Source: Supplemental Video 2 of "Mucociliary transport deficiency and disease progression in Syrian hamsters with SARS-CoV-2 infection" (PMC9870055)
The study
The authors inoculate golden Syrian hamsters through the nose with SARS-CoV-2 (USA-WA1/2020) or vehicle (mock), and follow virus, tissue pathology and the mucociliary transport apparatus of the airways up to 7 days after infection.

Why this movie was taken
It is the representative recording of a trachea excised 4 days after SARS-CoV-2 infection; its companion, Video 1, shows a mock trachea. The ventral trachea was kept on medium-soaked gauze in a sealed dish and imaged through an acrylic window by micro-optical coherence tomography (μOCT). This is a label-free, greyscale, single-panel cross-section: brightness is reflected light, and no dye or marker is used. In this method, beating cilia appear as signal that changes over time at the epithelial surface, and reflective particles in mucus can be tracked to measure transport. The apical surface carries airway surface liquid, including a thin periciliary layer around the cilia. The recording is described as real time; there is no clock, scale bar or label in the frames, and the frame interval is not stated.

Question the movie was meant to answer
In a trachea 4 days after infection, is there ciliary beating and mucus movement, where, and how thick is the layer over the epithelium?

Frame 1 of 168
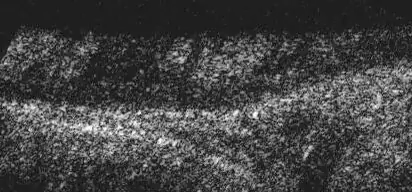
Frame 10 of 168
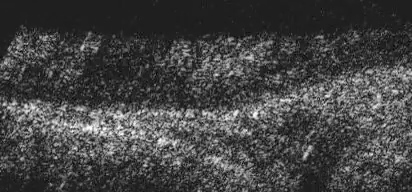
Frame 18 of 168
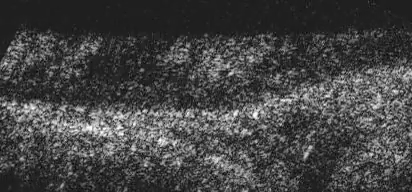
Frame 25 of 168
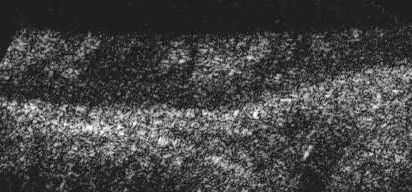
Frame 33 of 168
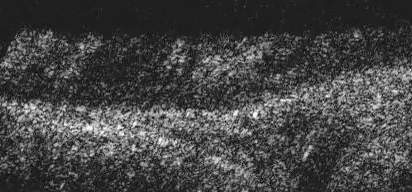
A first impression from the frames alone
Scatterers stay agitated inside a mucus layer that does not move. Seen: fine speckle in the clumps reshuffles between sampled frames, while their outlines, the cleft and brighter patches inside the large clump stay over the same fixed tissue points from first frame to last. Known: in an excised airway with working cilia, mucus is carried along the surface. Inference: small scatterers fluctuate within a cohesive, probably mucin-rich network that is not cleared. Agitation differs by place, strongest in the smaller clump, so the gel is probably mechanically uneven. Unmoving mucus that is still internally mobile is distinct from a rigid plug, and the movie may hold a label-free measure of its stiffness.

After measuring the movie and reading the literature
Stuck mucus still fluctuates inside after infection
In the one recording of a hamster windpipe four days after SARS-CoV-2 infection, the thick layer of airway material does not travel, yet the tiny reflectors inside it keep rearranging, and they do so two to three times faster in one small clump than in the rest, slowing as the recording goes on.

What is missing comes first: there is one infected movie, and no fixed mucus, beads or raw data. Cause and stiffness are therefore untested.

In a healthy trachea, cilia carry mucus along. Here, four days after SARS-CoV-2, a thick layer with bright clumps sits on the epithelium. The first reader thought it stays put while its contents keep moving. In this movie (1 of 1 infected) that is correct.

The layer is not transported. The large clump shifts by at most 0.15 pixel over 147 frames; the tracker detects an injected 0.005 pixel per frame, and the mock surface shows sloping tracks. The paper already plots this stasis in Figure 3B.

The internal motion exceeds noise. At equal brightness, frame-to-frame fluctuation is 22.8 grey levels in the mucus, 14.8 in the epithelial band and 14.5 in deep tissue. Slow fading is shared with live epithelium, so only the fast excess is specific to the layer.

The layer is uneven. Five frames on, the pattern keeps 0.83-0.87 of its covariance in the large clump and 0.63 in the small one, so the small clump loses it 2.2-2.8 times faster. None of 41 overlapping windows elsewhere is as fast, and the map repeats between movie halves independently of brightness.

Several results cut against a simple gel reading. The small clump slows through the movie (0.50, 0.67, 0.73 by thirds) and its edges draw in by about 2 pixels each. It may be relaxing or settling. The dark gap beside it is not fast.

Tissue below also changes in streaks along the beam axis, and its activity follows the small clump (r=0.61) while clean tissue does not (r=0.02). This fits light disturbed by changing material above. But the streaks fade more slowly than the clump, mock tissue fades too, and a shared trend is possible.

Regular ciliary beating is unlikely to drive the motion: 9 of 9 infected regions lack a peak where 3 of 5 mock regions have one, and a 5% modulation would have been seen. Irregular beating, which the paper shows in Figure 6D, through-plane flow and shed cells (Figure 4A) remain open. Confined passive motion is my best reading at 0.45.

Stiffness is not shown, because scatterer size also sets decay. The nearest opened paper measures OCT decay in stationary mucus with added nanorods. What remains is a label-free, single-movie case in infected trachea. Beads and fixed mucus in the same layer would decide it.

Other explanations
1. Noise, compression or vibration: 0.05. Against: brightness-matched tissue is quieter in every bin, decay ratios exclude uncorrelated noise, jitter is small. A weak 0.39-0.40 cycles/frame peak exists in tissue, not in clumps. Compression noise may differ in moving regions; raw data would be needed.
2. Shed epithelial or inflammatory cells, so intracellular motion: 0.2. For: desquamated cells at 4 dpi in Figure 4A. Against: the live epithelial band lacks the fast excess. No stain in the movie, so not excluded.
3. Residual ciliary stirring, or slow exchange through the 2 µm plane: 0.2. Against regular beating: spectrum test. Decorrelation does not grow towards the epithelium in the large clump. Irregular beating, which Figure 6D shows in infected trachea, and through-plane flow are not excluded.
4. Settling, drying or relaxation after mounting: 0.1 for the whole layer, about 0.35 as a contributor in the small clump, because that clump slows (0.50 to 0.73) and narrows.
5. Different scatterer size or density instead of stiffness: not testable here; competes directly with the mechanical reading.

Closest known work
NEAREST: PMC11060333 (opened): OCT autocorrelation in stationary human bronchial mucus gives nanoscale diffusion and solids concentration, uneven with depth. Same principle; differs in added gold nanorods, cultures and no infection. Left as new: label-free decay differences inside stalled mucus of an infected trachea, in one movie.
PMC9870055 (source, opened): stasis yes, internal fluctuation no.
PMC3660338 (opened): speckle decay reports viscoelasticity of biological fluids, but scatterer size and concentration also set it.
PMC3553101 (opened): μOCT airway method, 32 or 40 frames/s typical, 2 µm plane, heterogeneous mucus; decorrelation of stationary mucus not in passages read.
PMC9529266, PMC7093113 (opened): mouse tracheal mOCT with no bulk mucus transport; internal fluctuation not in passages read.
PMC12580178 (opened): dynamic mOCT contrast in human airway tissue; no mucus rheology found.
PMC8441543 (opened): OCT velocimetry in sheared mucus.
PMC3447542 (tried): not in the open collection, unread. μOCT particle-tracking microrheology was searched for and not found there; from memory it exists, so absence is not established.

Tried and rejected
Brightness-matched noise (rejected); duplicate frames and bulk jitter (none); lateral travel of fluctuating speckle (peak at zero shift in the large, small, left and far masses; mock shows only weak 1 px peaks by this test, so its positive controls are the mock kymograph and the synthetic drift); regular ciliary drive (no peak in 9 of 9 infected regions, 3 of 5 mock regions positive, 5% injection detected; the apparent 1.3-fold small-clump value at 0.238 in a check was a band-edge effect and vanished, 1.02, with a local background); local shift as the cause of the small clump's fast decay (not supported); brightness as the cause (r=-0.03). Dropped from my first version: "about three times" (measured 2.2-2.8), and a loose fluid zone round the small clump (the gap itself is not fast).

